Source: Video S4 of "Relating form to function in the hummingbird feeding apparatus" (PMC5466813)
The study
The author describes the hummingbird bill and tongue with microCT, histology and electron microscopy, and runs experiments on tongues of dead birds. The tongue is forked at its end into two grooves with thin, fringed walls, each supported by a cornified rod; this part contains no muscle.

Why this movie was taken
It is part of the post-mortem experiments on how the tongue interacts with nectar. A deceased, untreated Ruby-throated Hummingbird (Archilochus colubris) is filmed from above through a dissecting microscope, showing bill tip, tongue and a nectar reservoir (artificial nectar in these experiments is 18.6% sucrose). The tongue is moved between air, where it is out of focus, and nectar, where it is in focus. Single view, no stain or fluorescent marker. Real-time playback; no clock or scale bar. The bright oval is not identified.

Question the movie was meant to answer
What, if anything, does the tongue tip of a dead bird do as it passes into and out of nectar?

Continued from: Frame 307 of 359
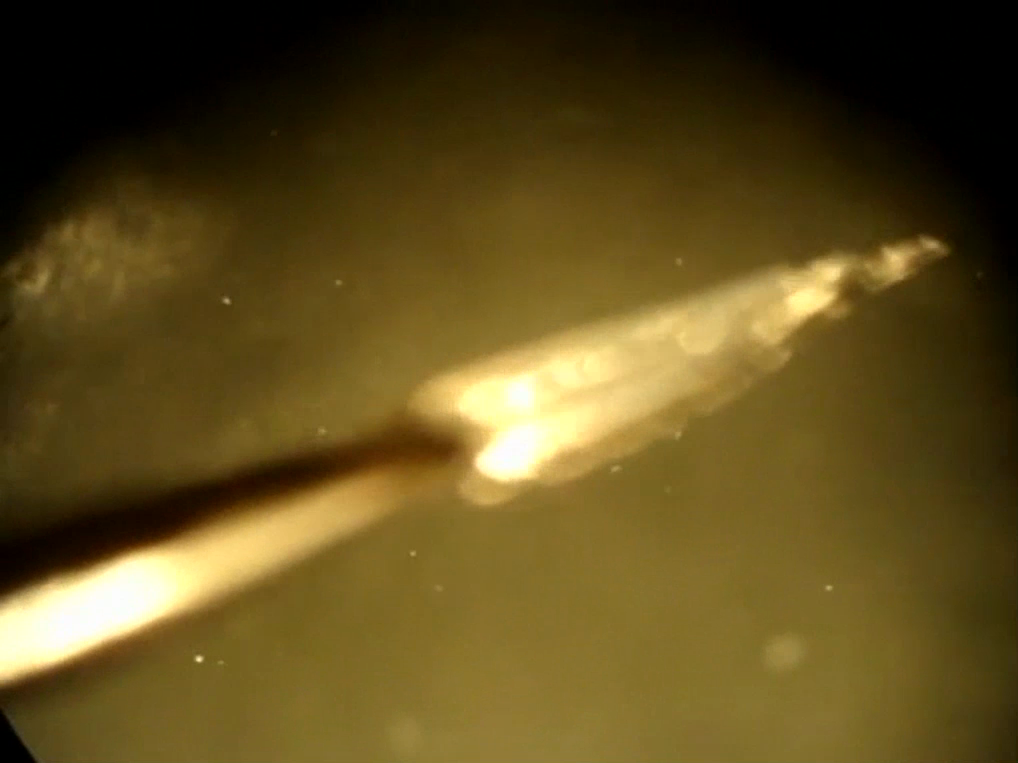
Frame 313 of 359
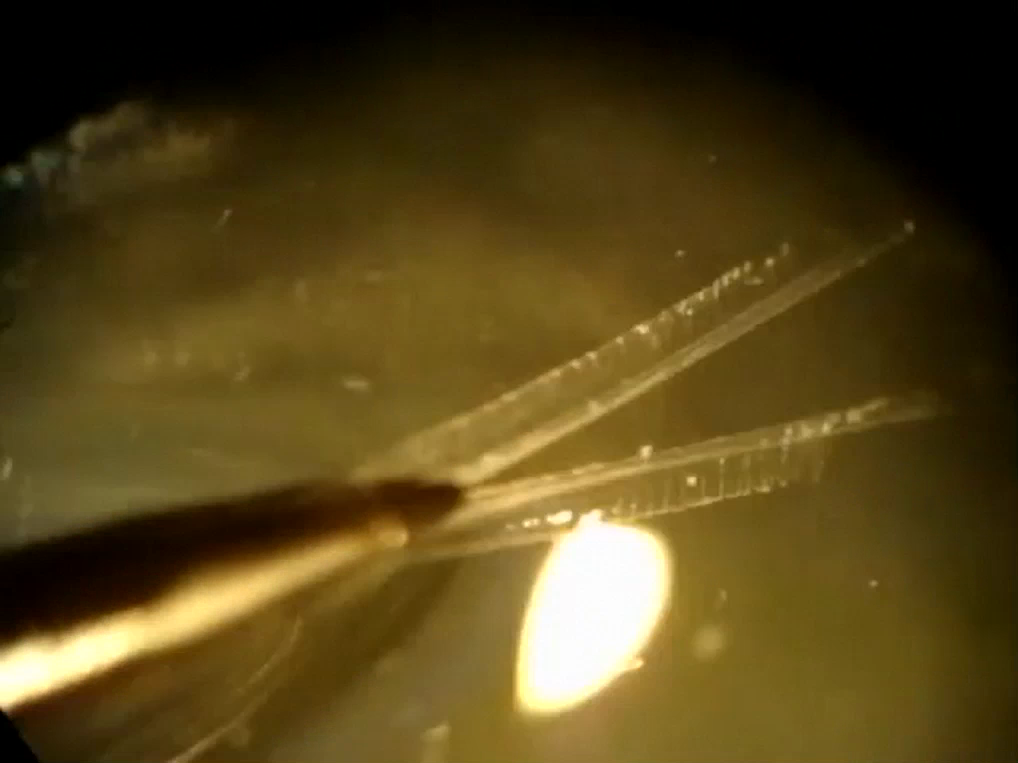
The dead tongue waits closed in air, then opens along its whole visible length between two consecutive frames. The wedge first holds its shape for about five frames, sharpening as it nears focus while its two ridges and beaded point stay in place. The film–keratin balance therefore lasts until nectar is reached. In the next frame both branches are apart, one wall's slats stand out like comb teeth, and both walls can be followed back beside the bill tip.

The tongue is caught deeper here than just after most earlier openings: the surface distortion already lies along the bill behind its tip. That leaves the wall edges near the bill in clear view. Any order of opening along the tongue is hidden within the one step.

The ridges part cleanly into two branches, each with its own rod and wall, supporting side-by-side grooves held by a shared film. The beads vanish, probably merging with the bulk nectar.

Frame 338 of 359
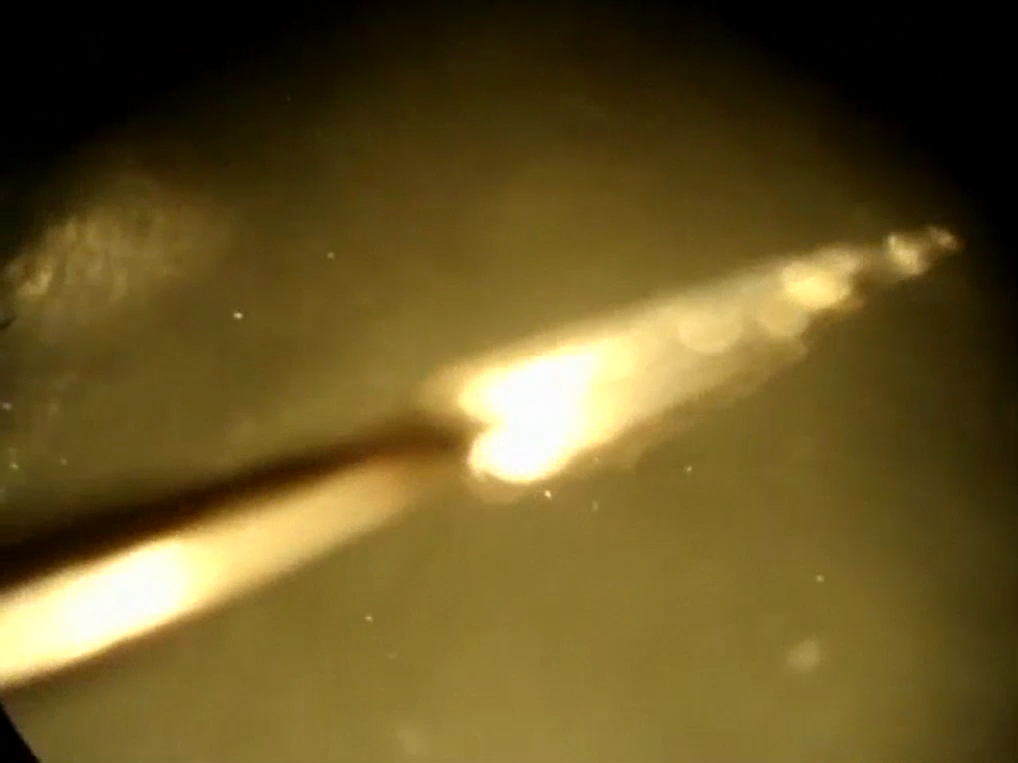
The dead tongue rests open in nectar, then closes between two consecutive frames as it is lifted out. Both branches keep their spread and their flared walls through more than twelve frames of submersion, again as expected of the keratin's relaxed shape. Even as the bill rises and the nectar surface deforms around it, the walls stay wide and only look less distinct through the curved liquid. In the last submerged frame the surface has drawn up around the bill tip and the branches are still apart; in the next the tongue is in air as one glossy wedge. This lift was too quick to catch the bill-to-tip bundling seen on slower ones.

The glints along one wall disappear and return with shifts of the bright oval while the wall keeps its shape, so they are probably reflections.

In air the wedge keeps its outline and two-lobed base, consistent with a balance between film tension and keratin stiffness. Its beads swell into smooth discs as focus softens, so their size cannot measure drainage or carried nectar.

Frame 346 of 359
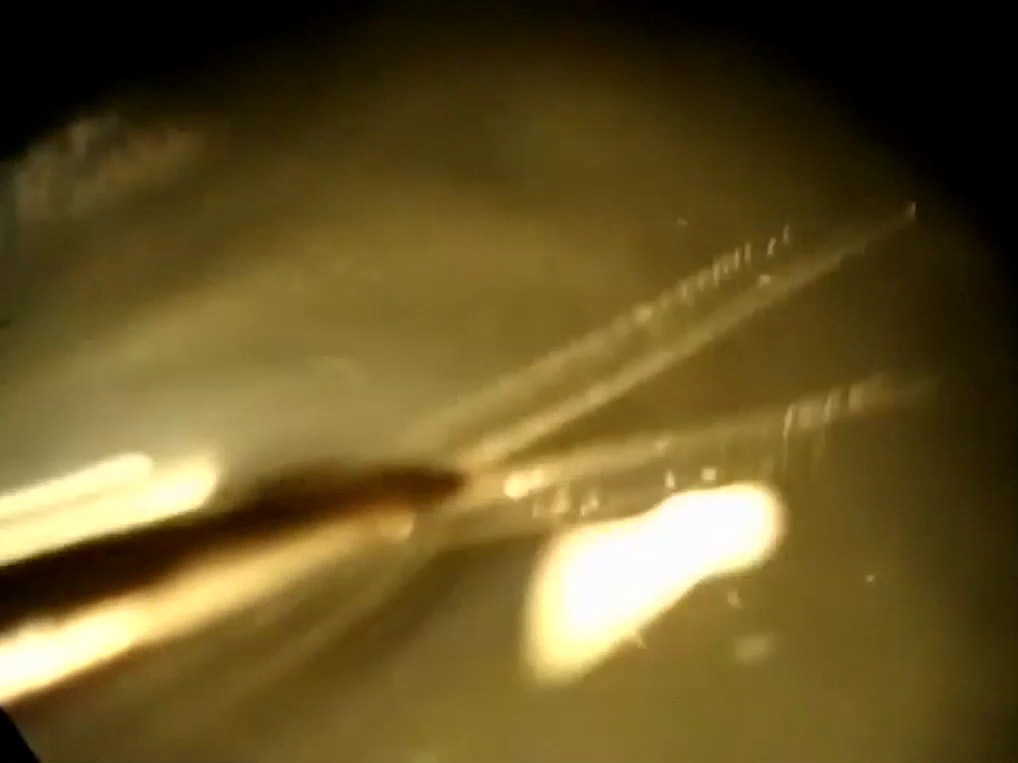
The dead tongue reopens between two consecutive frames once its point reaches the nectar, again with no nerve or muscle to drive it. Until then the closed wedge holds its two ridges and beaded point while it is lowered in air, so approach alone releases nothing.

One frame before opening, bright glints converge on the point, probably because the nectar surface has begun to bend around it, yet both branches remain bundled. Touching at the point therefore probably frees little by itself; the film has to merge with bulk nectar along the grooves before the bent keratin can recoil.

In the next frame the rods are widely separated and the outer slats stand free. One wall already lies well off its rod back to the bill tip, although the surface still curves around the bill behind it. This resembles the rapid whole-length opening seen before, and any tip-to-base order is too quick to resolve.

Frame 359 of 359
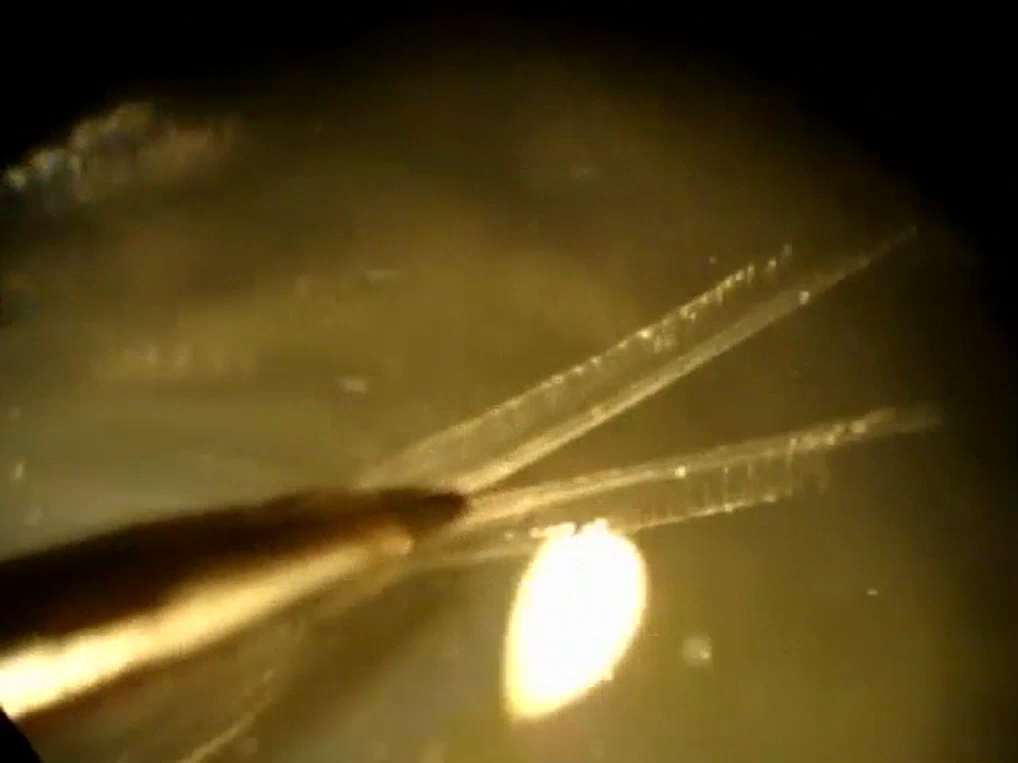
The dead tongue rests open in nectar, ending the movie in the same shape it has taken on each immersion. It had already reached its full spread when the branches sprang apart: the angle between the rods and the distance of each wall from its rod barely change afterward, even close to the bill. As the bill sinks over about four frames, the surface curve around it flattens and the wall edges beside the bill tip come into clear view, so their apparent widening is probably the view improving rather than the walls still moving. Rods and walls therefore seem to recoil together, within one frame step.

In the last frames the bill begins to rise and the surface bends around it again, yet the branches stay apart, so another closure is not seen.

Across the movie, this tip closes in air and reopens in nectar repeatedly without muscle or nerve activity, which supports film tension working against elastic keratin. Whether the closed grooves carry useful volumes of nectar remains untested here.

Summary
The tongue tip works as a passive elastic fork: cornified rods carry thin, fringed walls that spread in nectar and fold together in air. With the bird dead and no muscle in the tip, the likely forces are surface tension in the clinging nectar film and recoil of bent keratin.

The branches begin open in nectar (frame 1), then close and reopen twelve times. In air they form a glossy, beaded wedge (frame 136) that holds its shape while it waits. Every opening goes from closed wedge to fully spread between two consecutive frames (for example at 208, 313 and 346). Closing takes a single frame step on seven lifts (for example at 196 and 332). On the other five it is caught partway, and always the same way: the part near the bill bundles first while the outer ends stay spread under nectar (frames 101, 163, 227, 259 and 289). Submerged branches stay spread even when nearly still, and their walls keep nearly the same distance from the rods. The tip ends open (frame 359), close to its shape at frames 217 and 313, with no visible wear. Times are frame numbers because the movie has no clock; every third frame repeats the one before, so the real sampling is a little coarser than the frame count.

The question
The dead bird's tongue tip closes as it leaves nectar and reopens as it re-enters, repeatedly and without nerve or muscle activity. The movie answers this clearly for the one tongue shown: frames 1, 217, 313 and 359 show it open in nectar, and frame 136 shows it closed in air. It also shows where closing happens: along the tongue, at the retreating nectar surface. This agrees with other work on hummingbird tongues, in which fringes close at the air–nectar interface (PMC7671138).

It answers the mechanism only partly. Closing that follows the surface, and open and closed shapes that persist without movement, favour surface tension and elasticity over drag, but no force was measured. It does not show whether the grooves seal, how much nectar they hold, or whether a live tongue behaves identically.

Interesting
1. Closing runs like a zip from bill to tips and can be reversed midway: when the half-lifted tongue dips slightly, the bundle shortens, then lengthens again (289–295). Each stretch may close or reopen according to whether liquid covers it. Fairly sure of the sequence, less sure of the exact position of the join, which glare partly hides. Test with side-view high-speed filming at controlled speeds and with surfactant.

2. A fully closed wedge persists until just before opening, even as the surface seems to bend toward its point (just before 208 and 346). Release may require the film to merge with bulk nectar along the grooves, whereas a tongue with its ends still submerged opens by degrees. The abruptness is certain; the threshold is a guess. Test with stepwise lowering and synchronised force recording.

3. The wedge shows two ridges with a seam (around 307–312), and beads recur near its point. Two grooves may share one outer film, with fringes setting where liquid collects. Fairly sure of the ridges, unsure of the beads, whose size changes with focus. Test with dyed nectar, rapid freezing and cross-sections, and weighing.

